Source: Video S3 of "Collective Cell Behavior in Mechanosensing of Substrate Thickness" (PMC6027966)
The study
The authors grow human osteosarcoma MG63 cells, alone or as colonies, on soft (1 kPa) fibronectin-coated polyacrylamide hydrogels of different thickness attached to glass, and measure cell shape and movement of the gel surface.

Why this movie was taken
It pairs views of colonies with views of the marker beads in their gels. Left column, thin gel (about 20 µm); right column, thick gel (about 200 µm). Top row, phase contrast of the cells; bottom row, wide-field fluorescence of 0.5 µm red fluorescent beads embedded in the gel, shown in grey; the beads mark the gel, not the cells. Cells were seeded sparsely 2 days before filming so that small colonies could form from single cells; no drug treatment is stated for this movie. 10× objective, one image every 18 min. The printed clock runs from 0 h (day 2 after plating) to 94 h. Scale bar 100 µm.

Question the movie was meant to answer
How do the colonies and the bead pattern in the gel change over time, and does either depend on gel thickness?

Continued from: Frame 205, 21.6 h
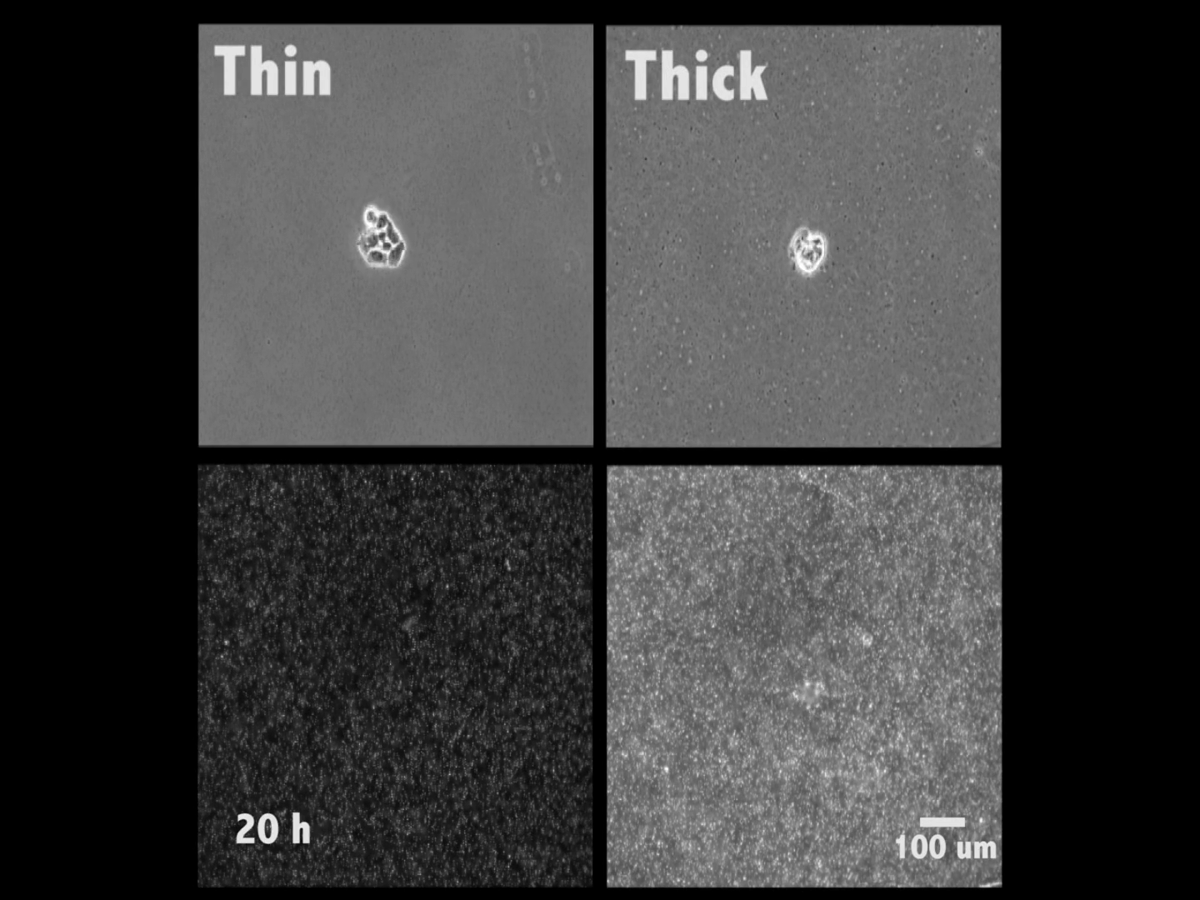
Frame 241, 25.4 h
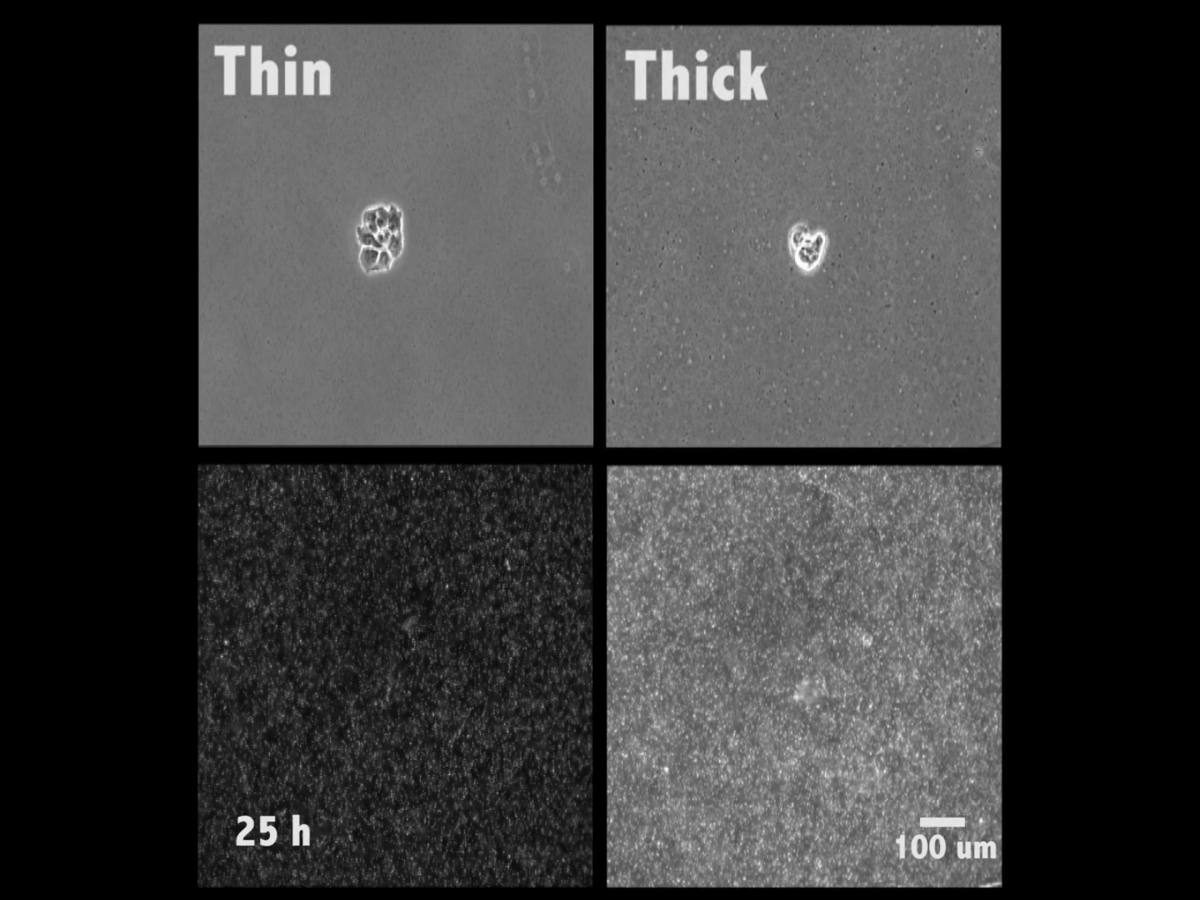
The rounded cell at the tapered end of the thin-gel colony flattens back into the group within about 40 min, and it probably divided. By about 23 h two small cells of similar size lie one behind the other where it had been. The narrow end then broadens, and by about 24–25 h the colony is an oval mosaic with roughly nine or ten outlines. By 25.4 h it is straighter-sided and about 115 µm long, probably held in shape by junctional and edge tension.

The thick-gel group settles into a notched, heart-like cluster with one cell body more distinct at its side, still cohesive and not spreading.

Both colonies now draw the gel in. Beads at the thick-gel edge lie about 3 µm inward and those 25–50 µm out about 2 µm. At the thin-gel edge the shift is about 1 µm, halving by 25–50 µm. From about 23.5 h a faint streak appears among the beads beneath the thin-gel colony and remains visible, consistent with local traction, although cell-associated light could also explain it. The thick-gel patch becomes somewhat more compact.

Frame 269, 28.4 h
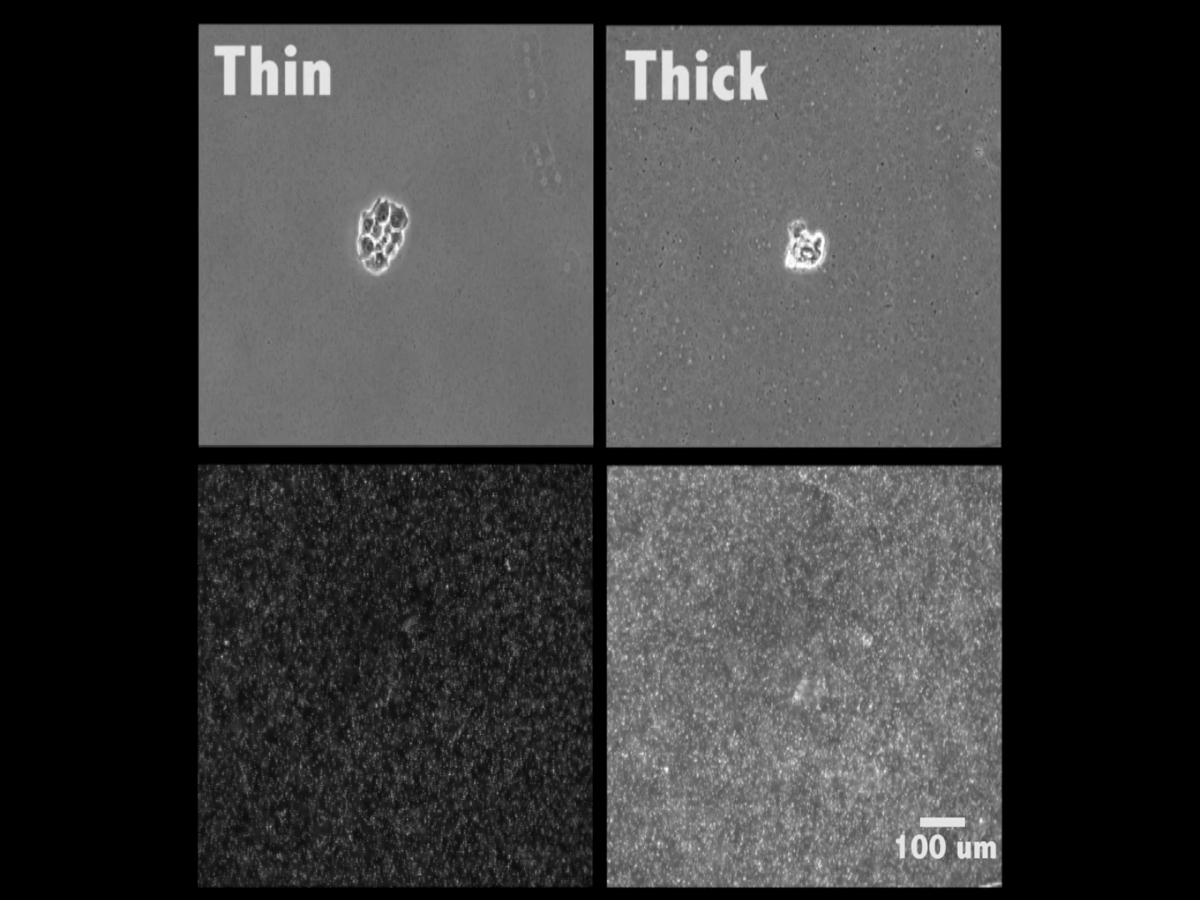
A transient disturbance passes through the thin-gel colony, which then re-forms as a longer mosaic. About an hour and a half in, cells on one flank become bright and overlapping while the opposite end bulges. Within another half hour the brightness fades, and broad, dark cells lie at one end. Mitotic rounding followed by respreading could explain this, but so could cells climbing over each other and sliding back. The colony ends as a smooth oval of about ten outlines, roughly 125 µm long, a modest gain in footprint that probably combines flattening with some growth.

The thick-gel group first tightens into a compact trefoil, then one cell pushes out and stays attached as a distinct lobe, so cohesion still wins over spreading.

The thin-gel streak stays put while the cells above it rearrange, which argues against cell-associated light and for a local crease or a feature of the gel. Beads at the thin-gel edge remain about 1 µm inward. Around the thick-gel group the shift eases to about 2 µm as the lobe moves out, a small relaxation rather than a release. Its patch becomes wedge-shaped with slanted streaks as the cells reshape.

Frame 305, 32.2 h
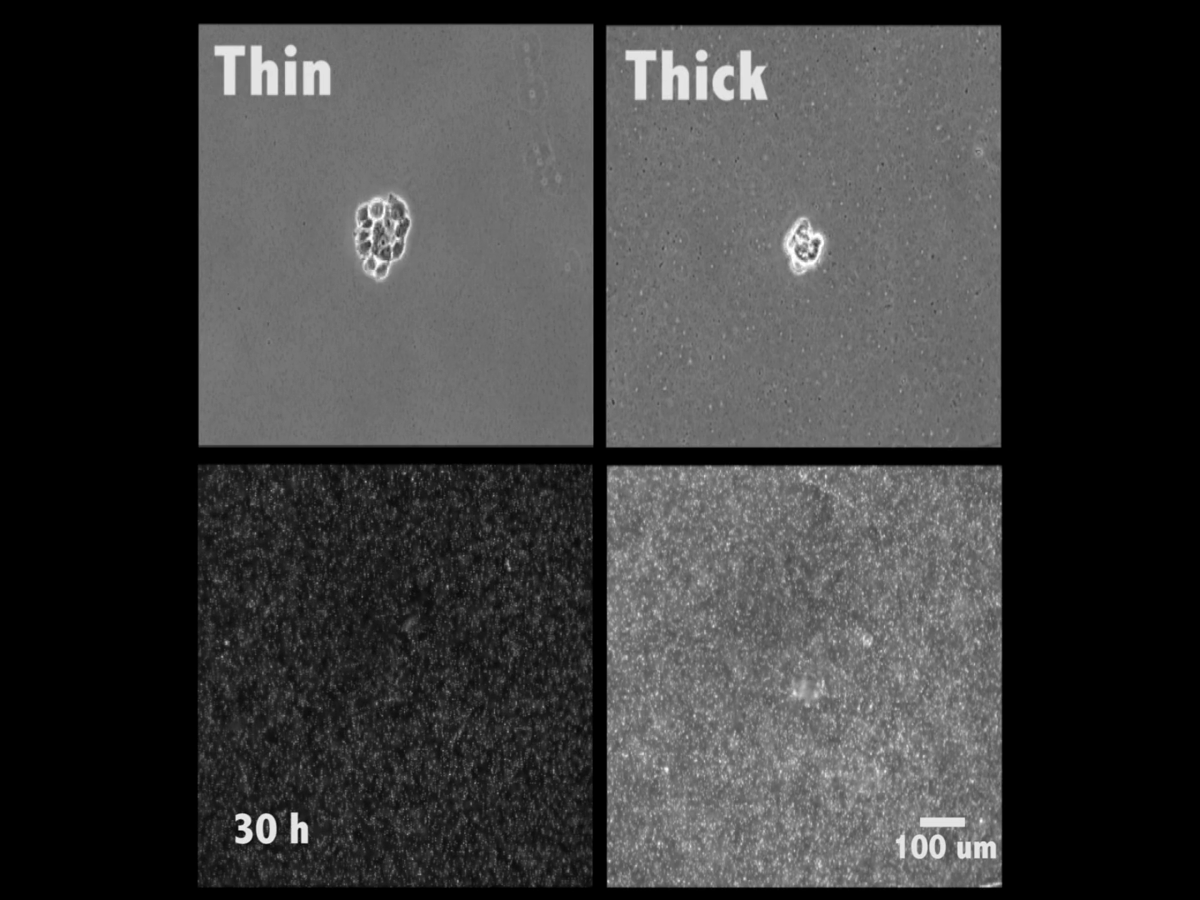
A thin-gel cell divides at the colony's narrow end. It rounds into a bright ball by about 31 h, with a dark bar across its centre that looks like a metaphase plate, and within half an hour two smaller cells lie side by side in its place. Small, bright cells also bulge along one flank and settle as several compact outlines, probably from further divisions. By 32.2 h another cell, near the opposite end, is round and bright-edged. About twelve outlines are now visible, up from ten, and the colony is roughly 140 µm long, so proliferation accounts for at least part of the gain.

The thick-gel group draws its protruding lobe back into line and tightens into a knobbly cluster of perhaps four cells, again without spreading.

As it tightens, its pull strengthens: beads at its edge lie about 3 µm inward and those 25–50 µm out about 2.5 µm. The thin-gel shift stays at or below 1 µm, and the streak beneath that colony fades by about 30 h, which suits a relaxed local strain or changing cell-associated light better than a fixed gel feature. The thick-gel patch breaks into several bright spots, then becomes rounder and hazier, following its cells.

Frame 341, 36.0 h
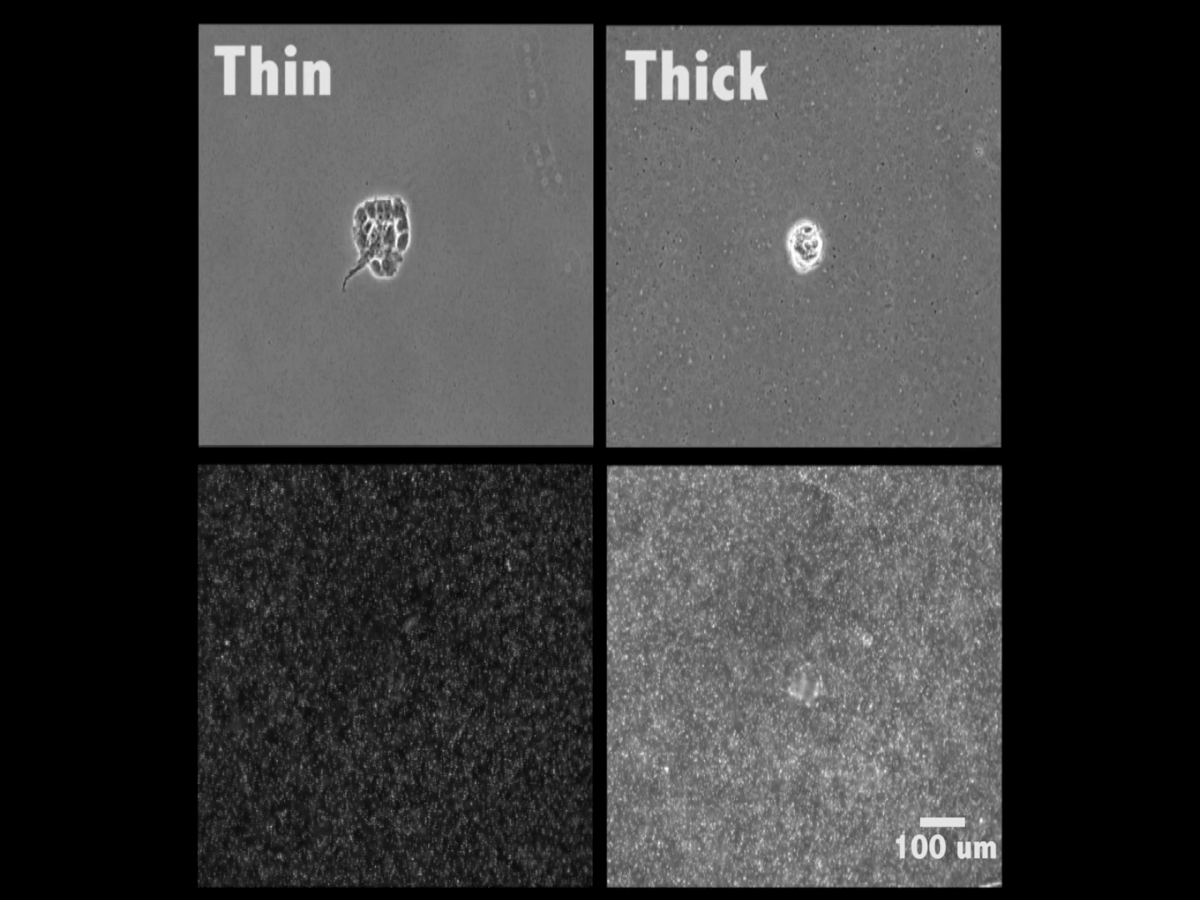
A cell at the flank of the thin-gel colony begins to reach out onto the gel while staying anchored to its neighbours. A fine process appears near the narrow end by about 33.5 h, then lengthens and thickens into a dark, tapered extension about 70 µm beyond the margin. Its persistence suggests integrin adhesions holding well enough to support actin-driven extension, possibly the start of leader-cell behaviour. The colony itself stays about 130 µm long, but its broad end straightens into a row of tightly packed cells, so this is local outreach rather than general spreading.

The thick-gel group also sends out a slender process, visible at 33.5 h, but it shortens to a stub within about 40 min and is gone by 35.4 h. The cells then tighten into a smooth oval. The contrast hints at firmer grip on thin gel, yet colony size differs too.

Bead shifts fit that contrast. The thick gel is drawn in by about 3.5 µm as far as 50 µm from the cells, so the process may have pulled on yielding ground. At the thin-gel edge the shift rises to about 1.7 µm but falls below 1 µm by 25–50 µm. The thick-gel patch broadens and rounds with its cells.

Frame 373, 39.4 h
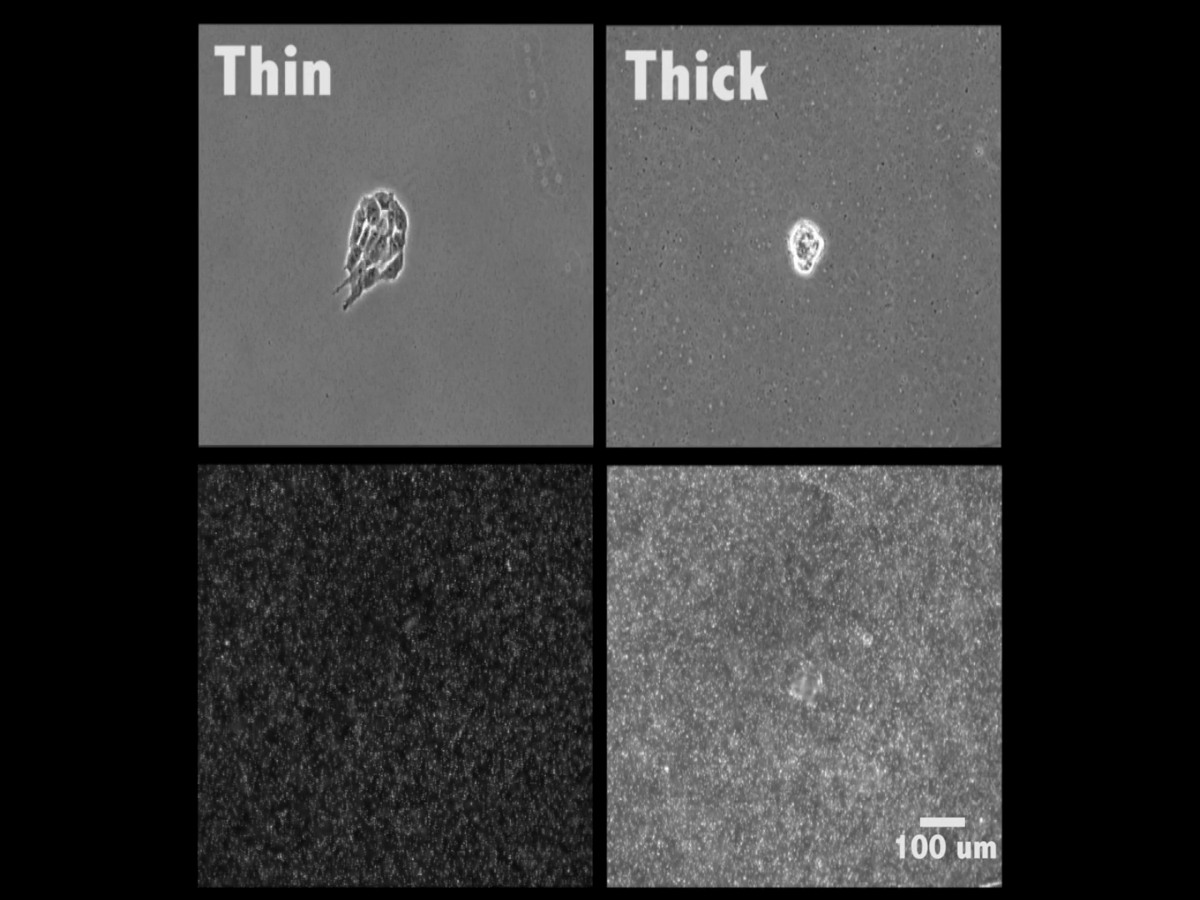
The thin-gel colony turns a single outreach into a small multicellular front. The dark process stays out for the first two hours or so. A second forms beside it late in the interval, and their bases broaden as cell bodies move toward them. Cells behind elongate along the same axis, and the broad end loses its straight row, giving a teardrop about 150 µm long, or 200 µm with the processes. Integrin anchorage at the tips, with tension passed through cell–cell contacts, probably aligns the followers, strengthening the leader-like interpretation, although the colony has not yet migrated as a whole.

The thick-gel cells remain a compact, bright-rimmed cluster with a slightly pointed end and no lasting process.

A faint hazy streak appears among the thin-gel beads near the bases of the processes, and beads at that colony's edge lie 1–2 µm inward, consistent with local traction. Around the far smaller thick-gel cluster the shift is 3–4 µm and still about 1 µm at 50–100 µm, so the weaker spreader deforms its gel more. That difference favours gel thickness over colony size as its cause.

The printed clock reads 35 h mid-interval, so the labelled hours may run late.

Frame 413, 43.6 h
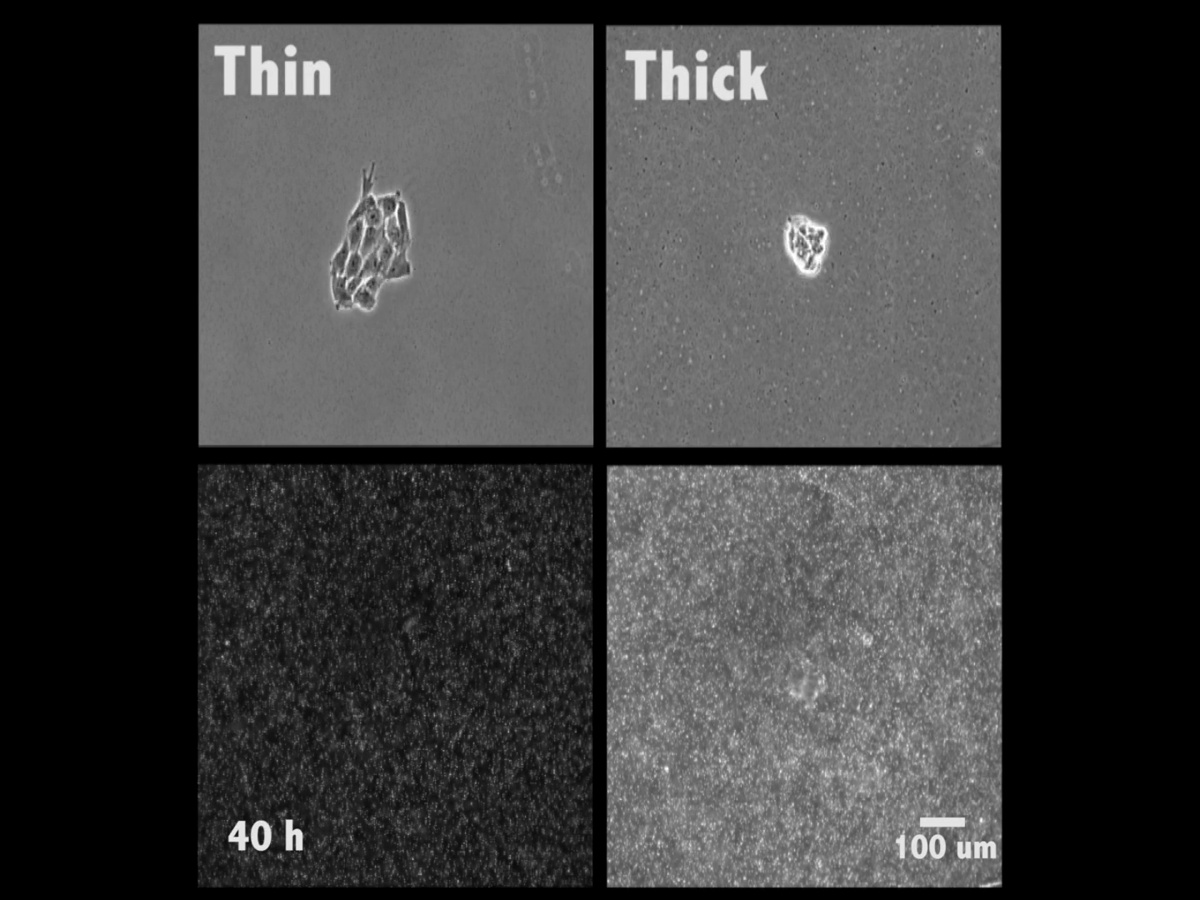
The thin-gel colony fills in its first front and then opens another at the opposite end. Cell bodies advance into the two processes over the first couple of hours, leaving a blunt, multicellular end where they had been. This supports grip and follower movement, rather than simple retraction. The cells flatten into a clearer mosaic of about fifteen outlines, roughly 185 µm long without its processes. A flank cell spreads into a triangle, and late in the interval a forked process reaches about 50 µm beyond the former broad end. Outreach at both ends fits outward crawling and spreading better than migration with one fixed leader.

The thick-gel cells change from an oval to a broader, angular wedge, still bright-rimmed and cohesive, without lasting processes.

The clearest thin-gel hazy mark lies beside the former broad end and stays fixed as cells move, so it is better read as part of the gel. Beads at the thin-gel edge stay just over 1 µm inward. Around the thick-gel cells the shift is about 3.5 µm at the edge and 1 µm at 50–100 µm, and the patch beneath becomes more lobed with its cells. The printed clock now reads 40 h.

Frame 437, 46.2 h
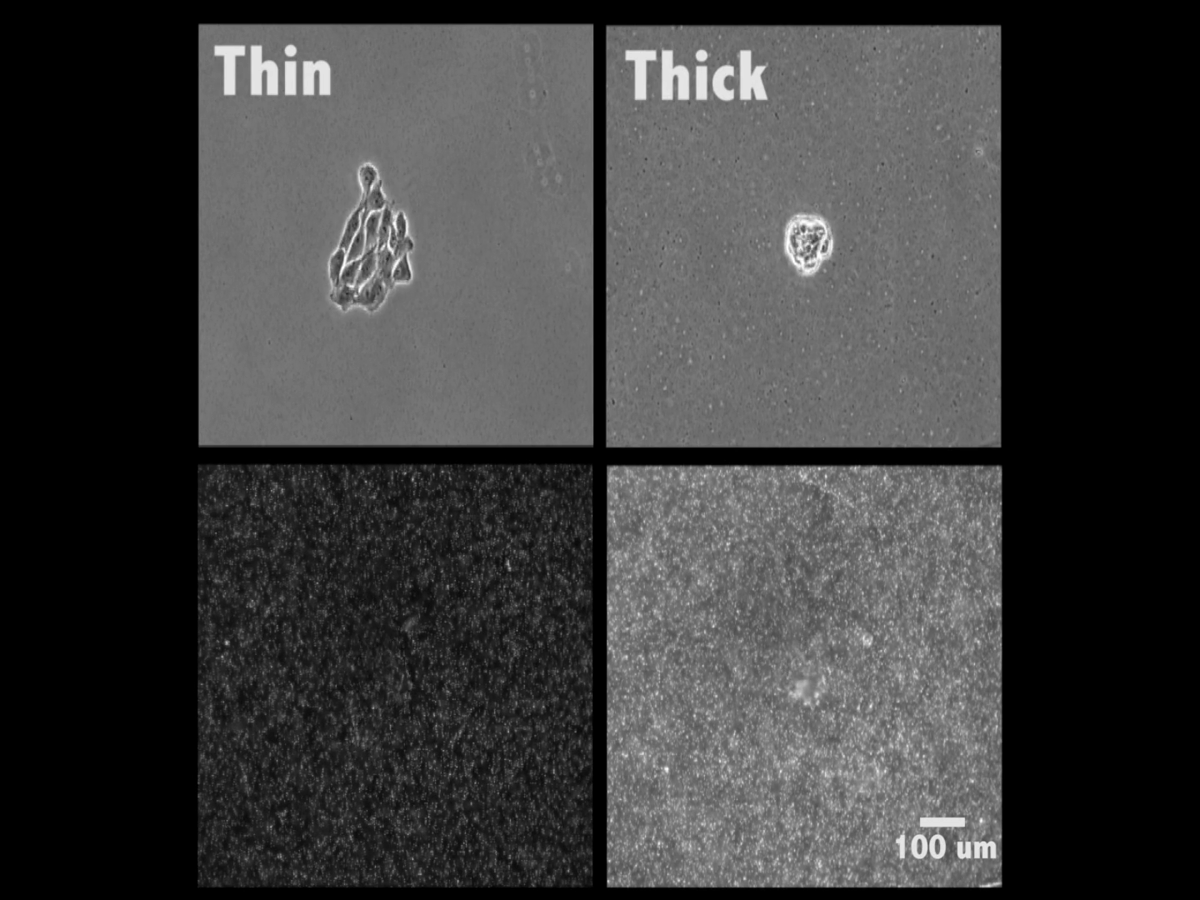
A cell on the thin gel moves its body out into the newest process while staying tied to the colony. The forked process merges into one tapered extension and lengthens slightly until about 45 h. Within the next hour, a dark cell body fills its tip as a rounded head joined to the group by a narrow neck. Front adhesions probably held while actomyosin drew the body forward. Followers elongate toward it and clefts open between them, suggesting tension along that axis. The opposite end stays in place, so the roughly 240 µm colony is stretching rather than migrating, with no clear gain in cells.

The thick-gel cells pass from wedge to heart shape, then round up, as cohesion and cortical tension would predict.

Late on, their patch condenses into a hazy core with short radial streaks. Inward pulling is the likely cause: surrounding beads have moved farther in, to about 4.5 µm at the edge and 3 µm at 25–50 µm, as the cells round up. The thin-gel mark stays while flank cells draw away, favouring a gel feature over current traction, and beads at that colony's edge are only about 1 µm inward.

